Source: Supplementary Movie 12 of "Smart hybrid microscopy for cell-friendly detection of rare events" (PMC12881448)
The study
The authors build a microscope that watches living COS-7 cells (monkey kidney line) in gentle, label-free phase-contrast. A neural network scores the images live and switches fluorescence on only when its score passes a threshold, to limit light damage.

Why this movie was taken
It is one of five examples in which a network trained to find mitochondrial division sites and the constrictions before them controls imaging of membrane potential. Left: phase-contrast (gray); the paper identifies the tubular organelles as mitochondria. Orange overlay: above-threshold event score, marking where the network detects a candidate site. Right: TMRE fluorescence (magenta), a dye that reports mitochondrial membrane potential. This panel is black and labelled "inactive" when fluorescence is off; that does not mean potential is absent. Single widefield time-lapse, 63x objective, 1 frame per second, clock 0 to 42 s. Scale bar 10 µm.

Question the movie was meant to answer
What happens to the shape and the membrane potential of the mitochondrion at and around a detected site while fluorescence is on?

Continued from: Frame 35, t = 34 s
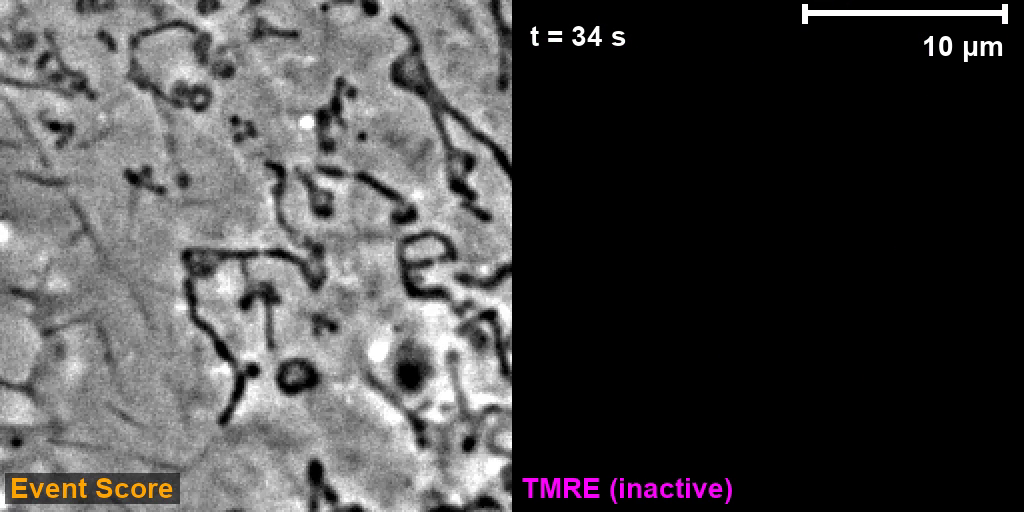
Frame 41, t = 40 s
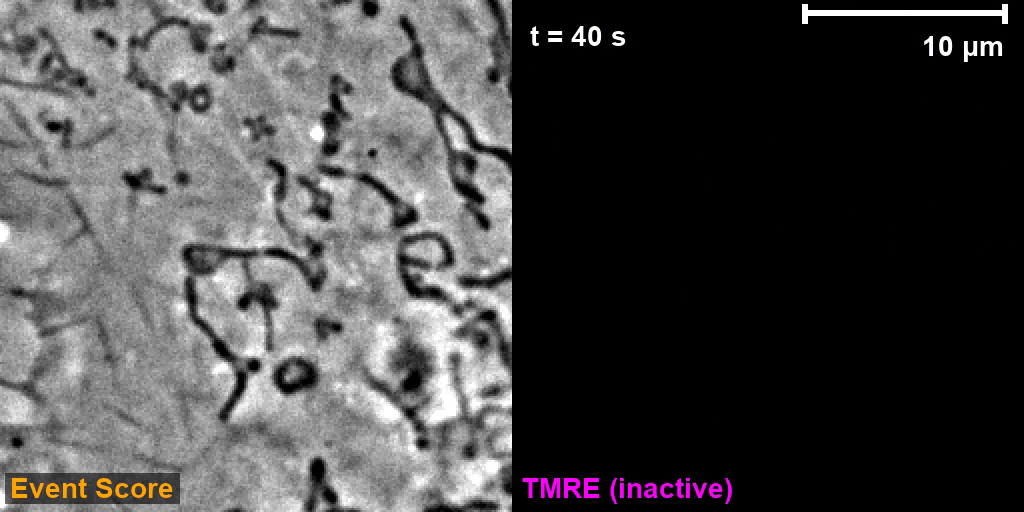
The mitochondrion keeps a narrow neck at the original site: at 40 s it is still paler than the tubule on either side, and no score has returned. The span between bulb and neck stays short, about 3.9 µm, so the tubule is slack again. This strengthens the case for a long-lived constriction that eases and tightens rather than division, although phase contrast cannot exclude an inner-membrane barrier. The adjoining flattened bulb grows smoother and fuller along the tubule, as it might if matrix were redistributing. Where the descending tubule meets the bulb, the small pale gap persists without recoil, so a thin, flexible link or intermittent contact fits better than a proven break.

On the dim branched mitochondrion, the rod swings back into line by about 36 s and stays joined or apposed through a narrow waist, while the longer sister arm buckles, probably from motor pushing or released tension. The loop's hook stays against the opposite wall, a lasting contact that could favour self-fusion without proving it.

With TMRE off, potential during these changes remains unmeasured.

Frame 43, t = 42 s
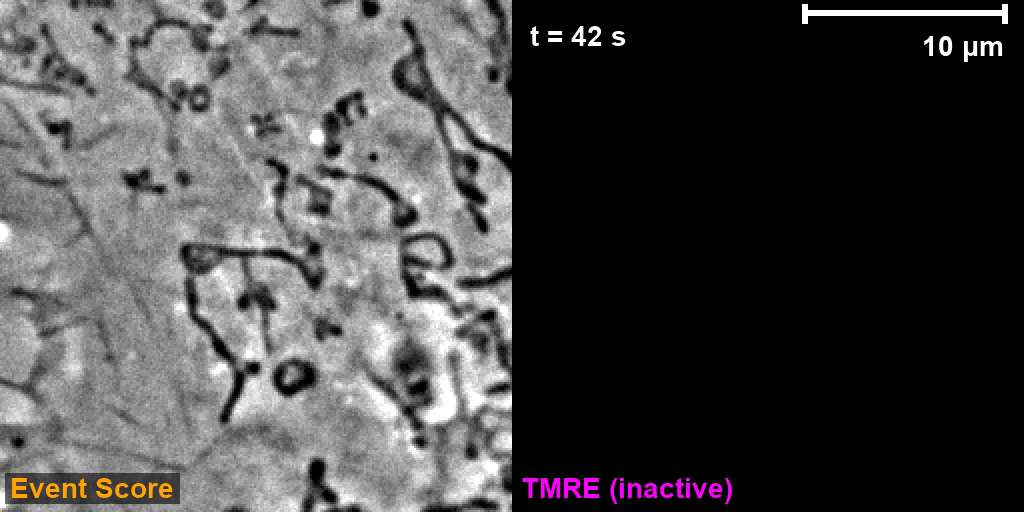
Mitochondria remain mobile to the end, but the original site shows no division: its tubule keeps its course from flattened bulb to swollen bend, with no score or recoil. Its contents are still paler at the neck, much as at the start of the movie. A stable constriction that deepened while the tubule was stretched, then eased as it slackened, fits best.

The fastest change is elsewhere. Between 41 and 42 s, the zigzag upper end of the short, beaded mitochondrion above the arched tubule swings sideways and folds into a hook. Motor pulling or released elastic tension could do this; the hook stays apposed to the beads, so no break is shown. The descending tubule's gap below the bulb, the docked rod's weak join to the dim mitochondrion's arm and the loop's closed contact all persist.

With TMRE off, final potential is unknown. While measured, constriction caused no obvious depolarisation on either side; daughter potentials could not be compared without proven division.

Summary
COS-7 mitochondria divide when ER, actin and Drp1 constrict a tubule, rejoin through mitofusins and OPA1, and move on motors; this is known from other work. Respiratory proton pumping keeps the matrix negative, so it accumulates TMRE.

In this movie, the tubule between the flattened bulb and the swollen bend carried a pale neck from 0 s, scored from 8 to 11 s. Renewed scoring at 13 s was followed by TMRE imaging from 14 to 33 s. Both sides were polarised, with a narrow TMRE dip at the neck. The span from bulb to neck stretched from about 3.7 µm at 7 s to 4.6 µm at 15–22 s, then shortened to 4.0 µm by 27 s as the neck partly refilled. The dip deepened again by 33 s, and a waist remained at 42 s. The neck most likely persisted without dividing.

Around it, mitochondria touched and parted. A separate short rod came in to the dim branched mitochondrion at 16 s, left by 20 s and docked again from 28 s. The open loop's hook met its opposite wall by 26 s and stayed there. The dim branched mitochondrion, scored briefly at 8 and 28 s, lost about half its TMRE. I saw no proven division or fusion.

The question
The movie answers the question partly. At the detected site the mitochondrion held its neck, which tightened and eased but kept its course between bulb and bend (compare 14, 21, 27, 33 and 42 s). TMRE at the neck was about 40% of the dimmer side at 14 s, 68% at 27 s and 48% at 33 s, never falling to background, so a matrix bridge probably remained. On the bulb side TMRE rose by about 15% as the tubule shortened and presumably thickened; on the other side it fell by about 18%, close to the field-wide dimming. Constriction therefore brought no obvious depolarisation, although small changes, or changes before 14 s or after 33 s, would be missed. Thickness and focus also affect brightness. Without proven scission, the movie cannot show what division does to potential or whether daughters differ. It also leaves open whether the two sides stayed electrically connected.

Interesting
1. The constriction tightened and eased together with stretching and slackening of its tubule. In other work, tensile force can drive a form of mitochondrial fission (PMC10998583), and Drp1 oligomers stall at preconstricted sites (PMC13364638). I am fairly confident of the stretch and of the lasting neck, but not of the cause. Imaging Drp1 and ER while pulling on the tubule, with matrix photoactivation on one side, would test whether tension sets the neck and whether the compartment stayed continuous.

2. The dim branched mitochondrion lost TMRE gradually from 14 to 33 s: its bulb by more than half and its arm tip by about 40%, while most neighbours lost 5–15%. Shared bleaching cannot explain so uneven a loss, and its phase-contrast image did not weaken. Partial depolarisation is likely; depolarisation of single mitochondria is known elsewhere (PMC8278022), and TMRM, a close relative of TMRE, can generate harmful oxygen species under light (PMC9146742). Its arm was scored at 8 and 28 s, but no division was seen. A potential-insensitive matrix marker, ratioed to TMRE, with FCCP calibration and different light doses, would test this.

3. A short rod that lay free inside the loop joined the loop's curled end by 4 s, forming a hook whose other end met the opposite wall by 26 s and stayed there to 42 s. The thread to the curled end beaded and nearly emptied at 29 s before filling again. Lasting apposition is fairly clear; fusion is a guess. Matrix photoactivation in the hook, with outer-membrane imaging and mitofusin or OPA1 depletion, would test it.

